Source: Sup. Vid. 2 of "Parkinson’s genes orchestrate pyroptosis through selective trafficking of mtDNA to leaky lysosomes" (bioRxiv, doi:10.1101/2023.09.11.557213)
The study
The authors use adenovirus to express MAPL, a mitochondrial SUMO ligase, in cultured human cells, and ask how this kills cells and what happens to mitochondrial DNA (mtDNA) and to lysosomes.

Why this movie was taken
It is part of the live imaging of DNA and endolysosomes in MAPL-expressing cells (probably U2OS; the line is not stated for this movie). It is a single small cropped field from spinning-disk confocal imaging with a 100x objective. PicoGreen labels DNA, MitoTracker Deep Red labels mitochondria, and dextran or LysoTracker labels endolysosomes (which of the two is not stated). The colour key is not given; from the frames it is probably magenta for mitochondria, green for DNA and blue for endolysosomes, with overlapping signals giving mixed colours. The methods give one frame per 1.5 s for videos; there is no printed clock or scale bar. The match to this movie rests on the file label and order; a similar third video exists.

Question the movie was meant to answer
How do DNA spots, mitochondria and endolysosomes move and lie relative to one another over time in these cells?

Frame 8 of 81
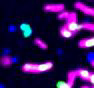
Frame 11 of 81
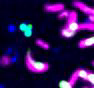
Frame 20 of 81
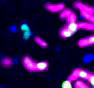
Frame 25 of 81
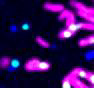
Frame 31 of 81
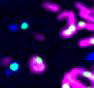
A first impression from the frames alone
One of two nucleoids disperses during the mitochondrial pull and does not become compact again. This mitochondrion begins with a compact nucleoid near each end. When one end is drawn out (frames 11-12), its PicoGreen spreads along the arm. The arm keeps a pale diffuse signal through about frame 26. Once the organelle rounds up, only one compact nucleoid is visible and it appears smaller than at the start. No departing spot is seen. Mechanical stretching may have unpacked the nucleoid, its DNA may have joined the partner, or it may have been lost in small pieces. General dye fading does not readily explain why one nucleoid disappears while its neighbour stays bright.

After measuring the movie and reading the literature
DNA spot smears briefly in a tugged mitochondrion
In one mitochondrion, a DNA spot smears for about three frames when that end is suddenly drawn out, partly re-forms, and is gone once the organelle has rounded up, but the movie cannot tell unpacking by the pull from merging with the other spot, a move out of focus or loss of dye.

Two tests limit any verdict. General fading is not enough: network DNA signal fell only to 0.90-0.94 while both foci of this mitochondrion fell to about 0.7 (frames 14-23). And depth, unclipped data and a TFAM marker are not available. This is one event in one mitochondrion.

What is seen: the mitochondrion begins with two DNA foci, the right one clipped by the display and the left one dimmer. Between frames 10 and 11 the left end swings up and thins. The left focus smears along the arm: its peak drops from 177 to 94 in two frames, and DNA signal outside the right focus falls from 0.44 to 0.25 of the right focus. Motion blur probably contributes.

The claim that it never becomes compact again is too strong. At frame 14 a peak of 167 is back at the bend, and in 8 of 10 frames to frame 23 the bend stands out from tip and neck, though less sharply than before the pull. Lobe size is not clearly changed; a slight loss of concentration (0.38 to 0.35), a flatter arm and a peak below its own earlier trend (132 against 165, range 141-225) count in favour of some spreading.

The claim that the neighbour stays bright is wrong. Corrected for clipping, it falls to 0.72 while the left signal falls to 0.68, so the unpulled focus loses about as much as the pulled one. This points to a change in the whole mitochondrion, such as focus, bleaching or dye loss (inference).

The left signal falls further than its partner only from about frame 24, as the organelle rounds up: 0.36 against 0.59, and finally 0.08 against 0.20. When the organelle is long again the other arm has no spot above 23, where 42 (partner's fall) to 106 (network's fall) would be expected. The second spot really is missing. Merging with the partner, spreading, or loss in faint pieces could each do this. The partner shows no gain, but its decline could hide one; no spot was seen leaving.

Neither of the two other movies repeats it. In one, a mitochondrion swings sharply while its foci stay compact, though its tip is not pulled in the same way.

The source paper and its published version use this movie only for delivery of DNA to a lysosome, and the figure crop omits this mitochondrion. The nearest opened work follows nucleoids carried in pulled tubules. What is left as new is a single transient smear followed by disappearance; unpacking caused by the pull is untested and I give it about 12%.

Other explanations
(1) The second nucleoid merged with, or came to lie on, the partner during rounding (f24-33): about 20%. For: the extra loss begins with rounding; one focus remains on re-elongation. Against: partner's fitted signal does not rise (16.2k at f27, 11.7k at f30-31), though a falling signal could hide a gain.
(2) Pull-caused lasting unpacking: about 12%. For: abrupt smear, flatter arm, peak below its own trend, more than field fading, no late focus. Against: focus at the bend in 8 of 10 frames; ratio to partner restored in f14-23; lobe size statistics not clearly changed; the unpulled partner loses as much over the same frames.
(3) DNA lost in pieces too faint to see: about 8%. For: late absence. Against: no free spot.
(4) Pure field-wide bleaching plus display clipping: about 5%; contradicted by the network control.
(5) Bleed-through or colour mixing: under 5%.
Motion blur probably contributes to f11-12 and cannot be separated from stretching at 1.5 s per frame.

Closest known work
Nearest, PMC7478960 (passages opened): nucleoids ride or move independently in thin tubules pulled out by KIF5B; PicoGreen used in part. Same: mtDNA in a drawn-out mitochondrial end. Differs: nucleoids are followed as discrete objects; no smearing found in the passages read. Left as new: only one unrepeated smear with partial re-forming and later disappearance.
PMC13627768 (review, passages opened): pearling moves nucleoids, which can stay at new positions. Differs: relocation, no pull.
PMC6143240 (passages opened): SYBR Gold nucleoids fade on imaging (to 66% over 100 SIM frames). Differs: dye and setting.
PMC12527936 (passages opened): PicoGreen 'puffs' leave GAL3+ lysosomes, not mitochondria.
PMC5595809 (search opening only): nucleoids often attach and detach, relevant to merging.

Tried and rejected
My first reading, that fading and clipping explain most of it, was weakened by the network control and is withdrawn as a full explanation. Bleed-through as main source of arm signal: rejected. Duplicate or spliced frames: none obvious; the frame difference of 13.6 at f10-11 coincides with real movement. A departing spot: none from this organelle in f7-30; small patches flagged in f11-13 lie on its edge or arm. Transfer to the partner during the pull: no rise at f10-14. One fitting run failed on a coding error and was redone. Raw green sums alone rejected because the partner is clipped.

